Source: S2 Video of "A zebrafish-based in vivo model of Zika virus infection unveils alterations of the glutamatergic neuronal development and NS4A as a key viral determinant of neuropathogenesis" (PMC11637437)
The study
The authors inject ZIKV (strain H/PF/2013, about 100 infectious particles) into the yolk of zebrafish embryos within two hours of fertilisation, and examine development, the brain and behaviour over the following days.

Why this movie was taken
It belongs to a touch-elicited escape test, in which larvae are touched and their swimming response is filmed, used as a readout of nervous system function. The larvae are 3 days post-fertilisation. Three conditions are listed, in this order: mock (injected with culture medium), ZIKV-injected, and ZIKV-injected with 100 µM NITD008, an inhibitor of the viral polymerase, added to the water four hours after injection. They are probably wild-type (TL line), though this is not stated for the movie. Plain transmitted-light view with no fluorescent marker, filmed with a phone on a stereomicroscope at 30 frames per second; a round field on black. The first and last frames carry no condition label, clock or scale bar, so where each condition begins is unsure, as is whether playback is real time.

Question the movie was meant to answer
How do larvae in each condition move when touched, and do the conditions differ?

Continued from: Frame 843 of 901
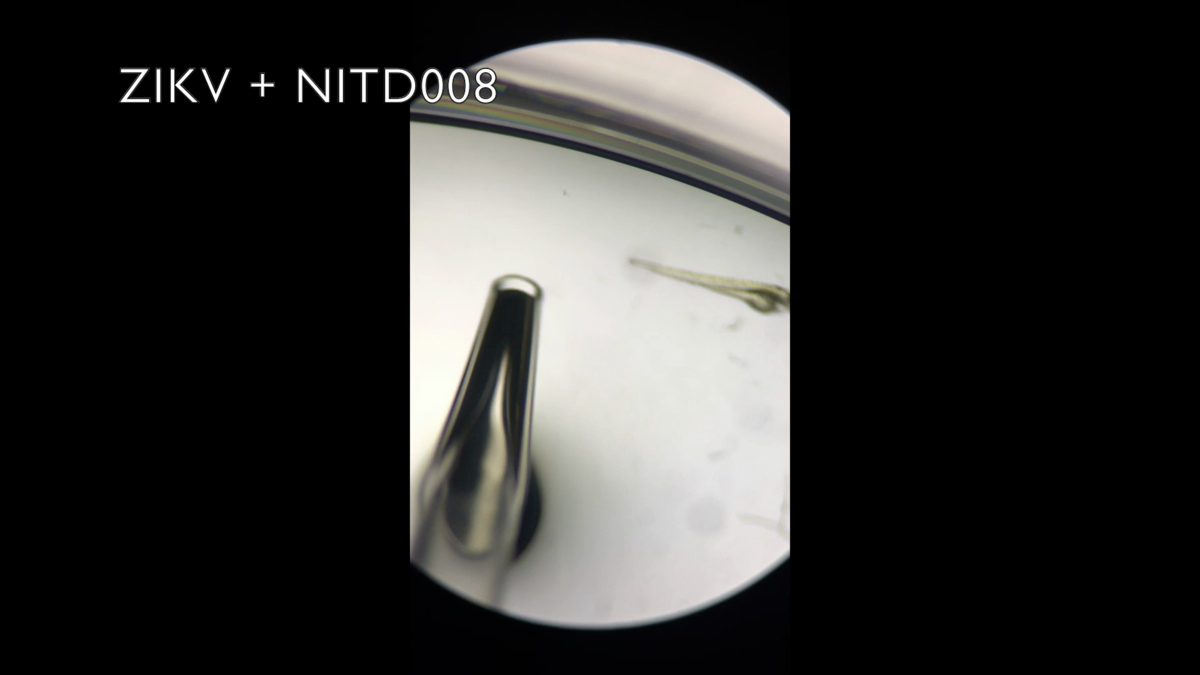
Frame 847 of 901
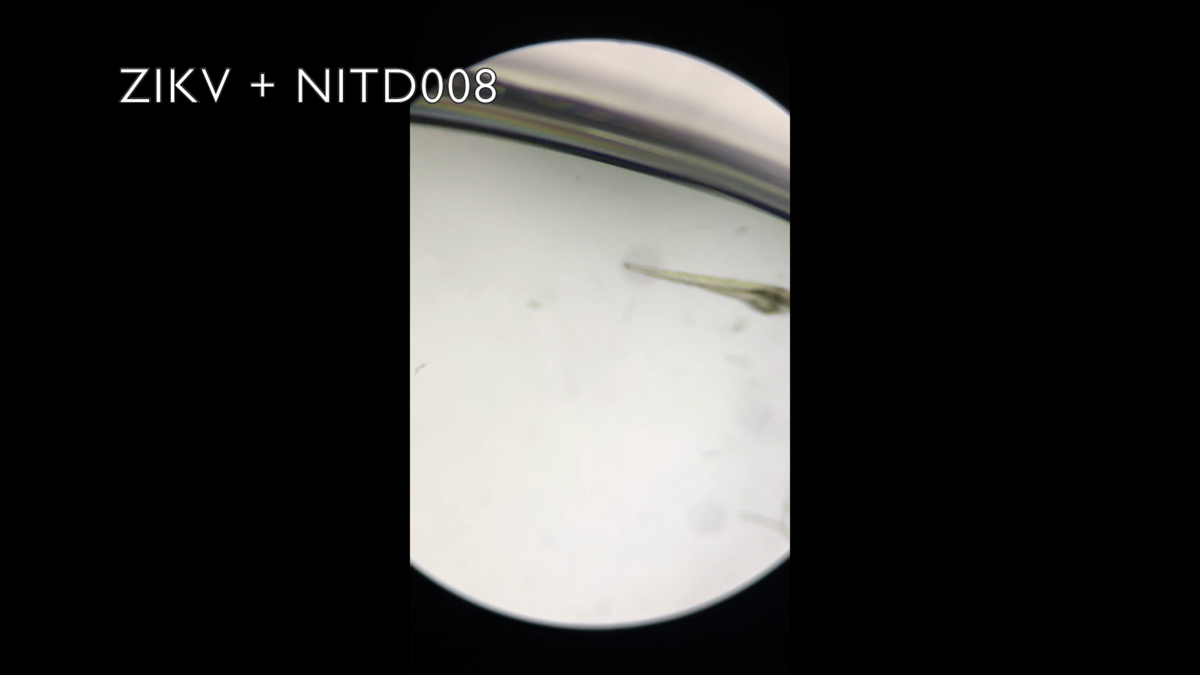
The NITD008-treated larva has ended its escape bout and is now at rest. Over these four frames (about 0.13 s if playback is real time), its yolk holds position and its trunk stays nearly straight, with no further headfirst travel. The tail tip shifts only slightly, about as much as the nearby debris. Because the dish wall changes shape a little as the probe leaves, altered refraction at the water surface probably explains much of this, although the last of the tail's relaxation could contribute.

This supports my reading that thrust was over by frame 843. At this body size, water drag stops a larva soon after its tail quits beating, so the quick halt suggests that the spinal swim circuit has fallen silent. The mock leader surged again shortly after a pause; no such surge appears here yet, but the interval is too short to call that a difference.

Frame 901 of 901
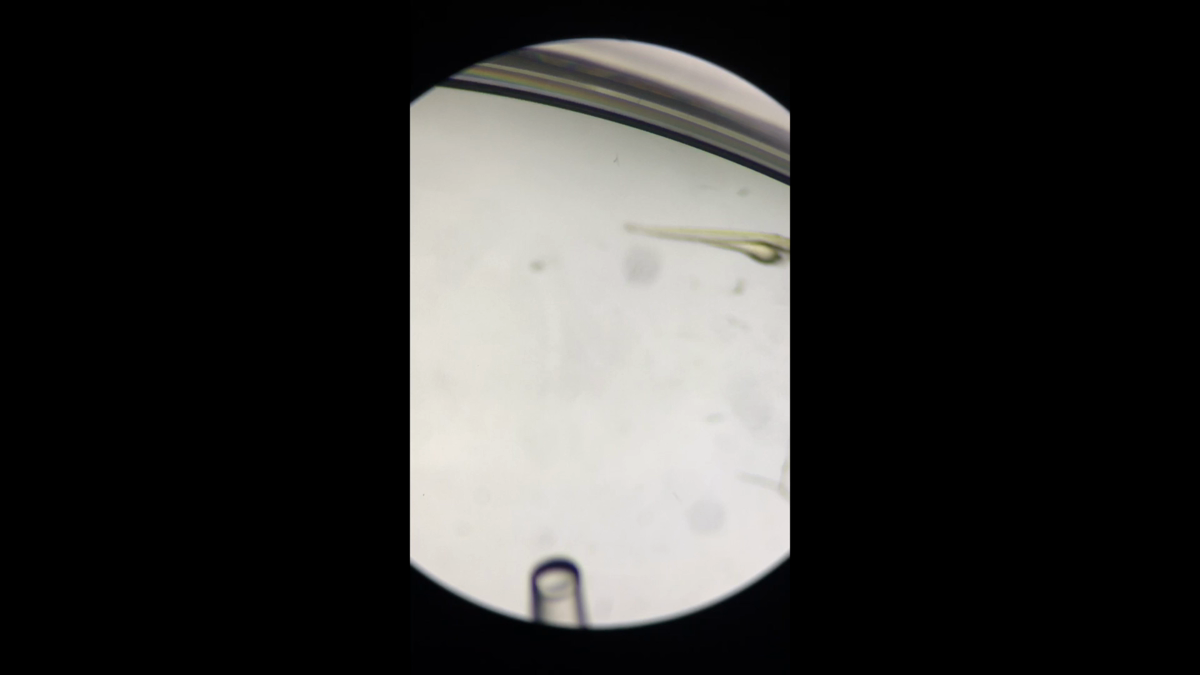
The NITD008-treated larva stays at rest to the end of the movie, about 1.8 s after its escape if playback is real time, without the renewed surge of the mock leader. From frame 857 to 865 its yolk and tail shift with the dish wall. Over the following second the tail lifts by only a few hundredths of a body length relative to the wall, a slow turn of a few degrees that fits passive drift rather than a muscle bend. The probe enters the water by frame 887, well short of its tail, and evokes no visible swim, so this is not another touch test.

Across the movie, larvae in the mock and treated groups escaped, whereas neither of the two clearly touched infected larvae did. This fits viral replication causing the deficit and NITD008 limiting it, but so few animals cannot establish rescue. Nor can the movie separate neural protection from preserved muscle and body shape.

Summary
At three days, touch neurons in a zebrafish larva's skin drive hindbrain and spinal circuits. These contract trunk muscle on one side, then alternate sides to swim. Times assume real-time playback.

A mock larva first tolerated slow pushing (to about 4 s), then swam off headfirst by more than a body length within about 0.07 s (5.3 s). Brisk tail contact at 7.8 s set all three larvae of a group bending within about 0.07 s and away within about 0.13 s. The leader swam two more short bouts without a new touch (about 8.0-8.5 s), and the group then settled.

From 10 s, the infected larvae showed tails curled toward the back, swollen pericardial sacs and bulky yolks. Two of the three were touched, one at about 12.8-13.9 s and the other at about 15.5-16.2 s. Each was displaced only while the probe pushed it, without a clear escape. The third was not clearly touched.

From 20 s, the NITD008 segment showed a nearly straight larva. It probably escaped at 21 s and clearly did so at 27.8-28.0 s: it bent, straightened and advanced headfirst, then stopped by 28.1 s. Movement therefore followed body form as well as treatment, so neural function cannot be isolated.

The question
The movie answers this partly. Mock larvae swim off rapidly after touch (frames 159-161 and 233-237), though slow pushing fails at first (frames 77-115). Two infected larvae make no clear escape despite firm or sustained contact (frames 385-419 and 467-487). An NITD008-treated larva escapes after touch (frames 835-843), and probably earlier (frames 631-633).

The direction of the difference is therefore visible, and it fits viral replication causing the deficit. The movie does not establish its frequency or size, because few animals were tested and touch strength varied. Nor does it locate the fault in sensing, circuits, muscle or body shape. A drug-only control is not among the listed conditions.

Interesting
First, all three infected larvae curl toward the back and have apparent pericardial oedema (frames 301, 533), unlike the treated larva (frames 711-723). I am confident of the shapes but not their cause. In other work, zebrafish mutants with defective motile cilia, which drive cerebrospinal fluid flow, fail to straighten and become "curly tail down" (PMC9836392). The opposite curl here therefore argues against a simple loss of that flow, though disturbed notochord, muscle, fluid signalling or general toxicity remain possible. Urotensin-peptide assays, muscle staining, heart-rate measurements and viral RNA mapping could separate them.

Second, the touched infected larvae show no bend that can be told from pushing or from light bent at the water surface around the probe. In the same study's movie of two-day embryos, an infected one beats its tail vigorously while staying near its place. If the two ages are comparable, the motor circuit works at first and may fail later, or larvae at three days may simply need a stronger touch. High-speed filming with motor nerve recordings at both ages would distinguish these.

Third, untouched mock neighbours left with the touched larva (frames 233-237). Collision or a water jet sensed by skin or lateral line could have recruited them. The joint departure is clear; the route is a guess. Calibrated jets and lateral-line hair-cell ablation could test it, including in infected larvae.

